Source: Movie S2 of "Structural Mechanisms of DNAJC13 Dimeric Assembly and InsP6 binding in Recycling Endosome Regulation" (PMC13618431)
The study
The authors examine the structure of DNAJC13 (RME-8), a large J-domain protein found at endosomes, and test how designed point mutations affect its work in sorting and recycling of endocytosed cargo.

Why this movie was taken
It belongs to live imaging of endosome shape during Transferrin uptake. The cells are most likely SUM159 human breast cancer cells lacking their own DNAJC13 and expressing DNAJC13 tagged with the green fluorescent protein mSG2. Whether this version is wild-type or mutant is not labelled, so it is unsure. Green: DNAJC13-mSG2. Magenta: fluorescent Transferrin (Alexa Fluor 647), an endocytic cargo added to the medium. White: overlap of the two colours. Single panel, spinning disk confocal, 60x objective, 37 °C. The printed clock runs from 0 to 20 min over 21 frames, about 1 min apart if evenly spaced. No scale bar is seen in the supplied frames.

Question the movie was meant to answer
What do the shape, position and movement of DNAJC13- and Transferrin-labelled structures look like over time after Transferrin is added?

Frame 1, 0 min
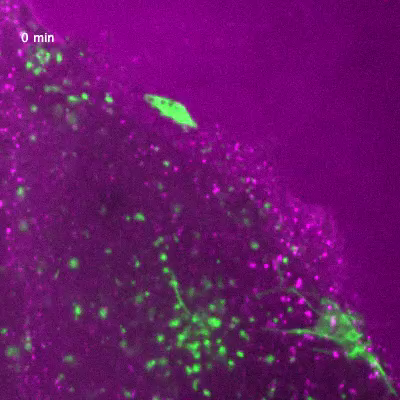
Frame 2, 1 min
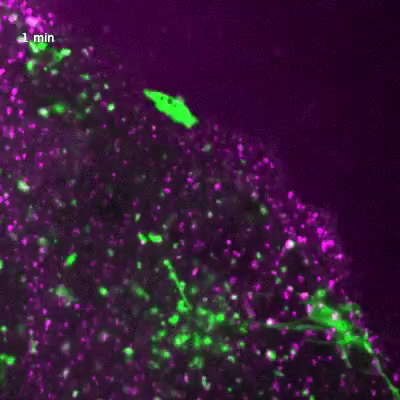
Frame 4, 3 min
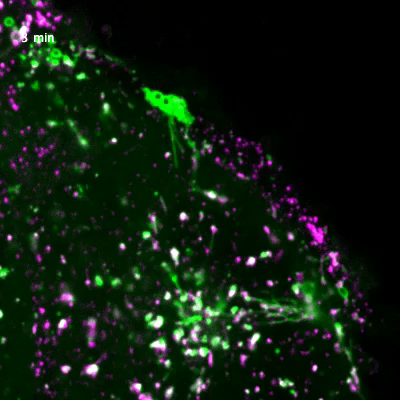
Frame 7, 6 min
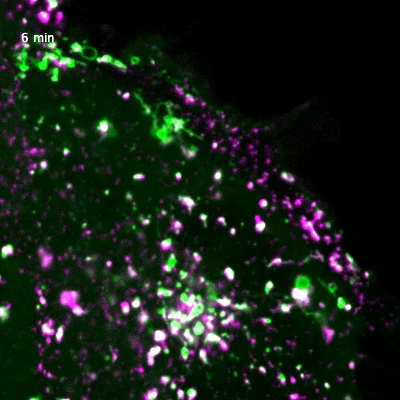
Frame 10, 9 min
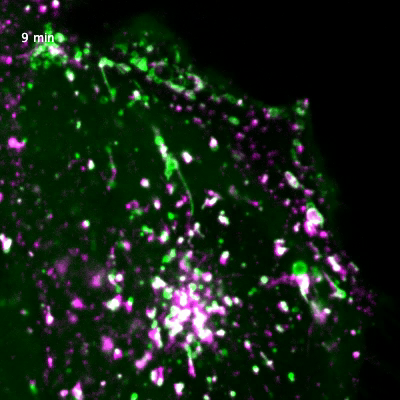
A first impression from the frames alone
Two distant DNAJC13 masses unpack into inward tubules within the same few minutes, as if responding to a common trigger. Seen: at 0 min both masses are far larger and denser than ordinary endosomes. The spindle is stable for about two minutes, sprouts processes from 2-3 min, shows several round holes at 3-4 min, shrinks to a looped knot by 6 min and is reduced to small rings by 8 min. The branched mass becomes a fan at 2-3 min and is mostly gone by 6 min. Both send processes toward the same deep cluster. Inference: the shared timing, just after Transferrin addition and while the medium signal falls, suggests a cell-wide trigger (warming, medium or serum change, receptor signalling, imaging light) that releases stored endosomal membrane under motor pull. Such DNAJC13-dense reservoirs are not explained by the background. They may result from expression level or a mutation, and two masses could coincide by chance.

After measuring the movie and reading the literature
Edge endosome clumps unravel inward, out of step
In one cell, two large clumps of DNAJC13-coated membrane at the edge move inward and unravel along thin tubes soon after Transferrin is added, but one breaks up three to five minutes before the other and a third clump forms and loosens later, so a shared trigger is not shown.

The tests that would settle cause cannot be run: there is no baseline before Transferrin, no second cell and no inhibitor. What follows concerns one cell, with two early masses and one later one.

Both early masses are real and far larger than neighbouring endosomes. The spindle holds until 3 min, opens into a network at 4-5 min and ends as a small knot displaced inward at 8 min. Round holes are visible from the first frames, so it looks like packed rings rather than solid protein. The fan shrinks from 2330 to 659 px in six minutes and moves inward, leaving a remnant. Tubules fill the corridors to the deep cluster and stay scarce in two control corridors.

The shared trigger is not supported. The largest piece of the fan falls below half its early size at 2-4 min and the spindle at 7 min, at all five thresholds tried. The fan already has long inward processes at 0 min. A third mass, a looser row of rings, forms at 10-14 min, sends a tubule inward and separates by 16-17 min with no new addition visible. On the other side, tubule lengths in the two corridors do peak together at 4-5 min, and early focus settling blurs the start. A staggered response to the medium change remains possible.

The spindle receives Transferrin late. Only 0 of 27, 0 of 33 and 2 of 50 other edge objects are lower at 1, 2 and 3 min; it matches the general level at 8 min. The later cluster is also poor. The fan is not late, so this is no general property of such masses, and without a fluid-phase marker the source of the rings is unknown.

The paper reports tubules emanating from endosomes in monomeric-mutant cells, and one s1m2 cell in Fig. S7B shows Transferrin-poor edge rings with tubules. This suggests, without proving, that the unlabelled cell is such a mutant. Against that, the few fixed mutant cells shown at 10 min have no edge mass, and losing WASHC2A gathers endosomes centrally. The nearest other paper opened finds mutant DNAJC13 clustering endosomes near the nucleus. What remains new is the sequence itself: dense edge masses unpacking inward, out of step, with a later recurrence, in one cell. I rate it a new case of a known kind.

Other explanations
1. Common trigger at addition (medium, serum, warming, light), about 0.2. For: coincident tubule peaks; cell edge near the spindle advances about 20 px by 3 min and 35 px by 9 min. Against: 3-5 min lag, fan processes at 0 min, later third mass. A trigger with different delays cannot be excluded; two masses in one cell give no statistical power.
2. Edge advance loosening a compressed cluster, about 0.15. For: spindle timing. Against: the edge measure near the fan is too noisy to test.
3. Masses leaving focus, about 0.05 as the whole account. For: settling in the first 3 min, which may affect the fan decline. Against: the spindle breaks up after that, and its remnant stays sharp, moves inward and gains Transferrin.
4. Over-expression aggregate or condensate, about 0.1. For: densest, saturated signal; strong rescue expression of some variants. Against: lumens, tubules, later Transferrin.
Shares sum to 1 with the best explanation; genotype is a separate question.

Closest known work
Nearest opened: PMC13618431 (source): same labels, ring endosomes and long tubules in monomeric mutants. Left as new: dense edge masses that unpack inward, their lag, a later similar cluster, and late Transferrin in the spindle, in one cell.
PMC12404652 (opened, passages): DNAJC13 J-domain and double mutants cluster endosomes near the nucleus (for example 10% of cells for hpd, 20% for ylt1(hpd)); same protein, different place, no unpacking.
PMC8325962 (opened, abstract passages only): retromer- and JIP4-positive recycling tubules on macropinosomes; similar membrane behaviour, other proteins.
PMC8203412 (not opened, search abstract): Rab10 tubules from ruffles move towards the perinuclear area.
Freeman 2014, PMC4004978 (not available): RME-8 and tubulation, title only.

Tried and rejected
Mass conservation by total intensity: rejected, saturation and changing background. Edge position near the fan: too noisy. Matching to a Fig. S7 panel by eye: none found. Edge position as the reason for low Transferrin: rejected by edge-matched objects. Large size as the reason: cannot be dismissed at 1 min, is at 2-3 min. Repeated frames: none. My earlier statement of a two-to-four-minute lag is replaced by the five-threshold measure, 3-5 min.

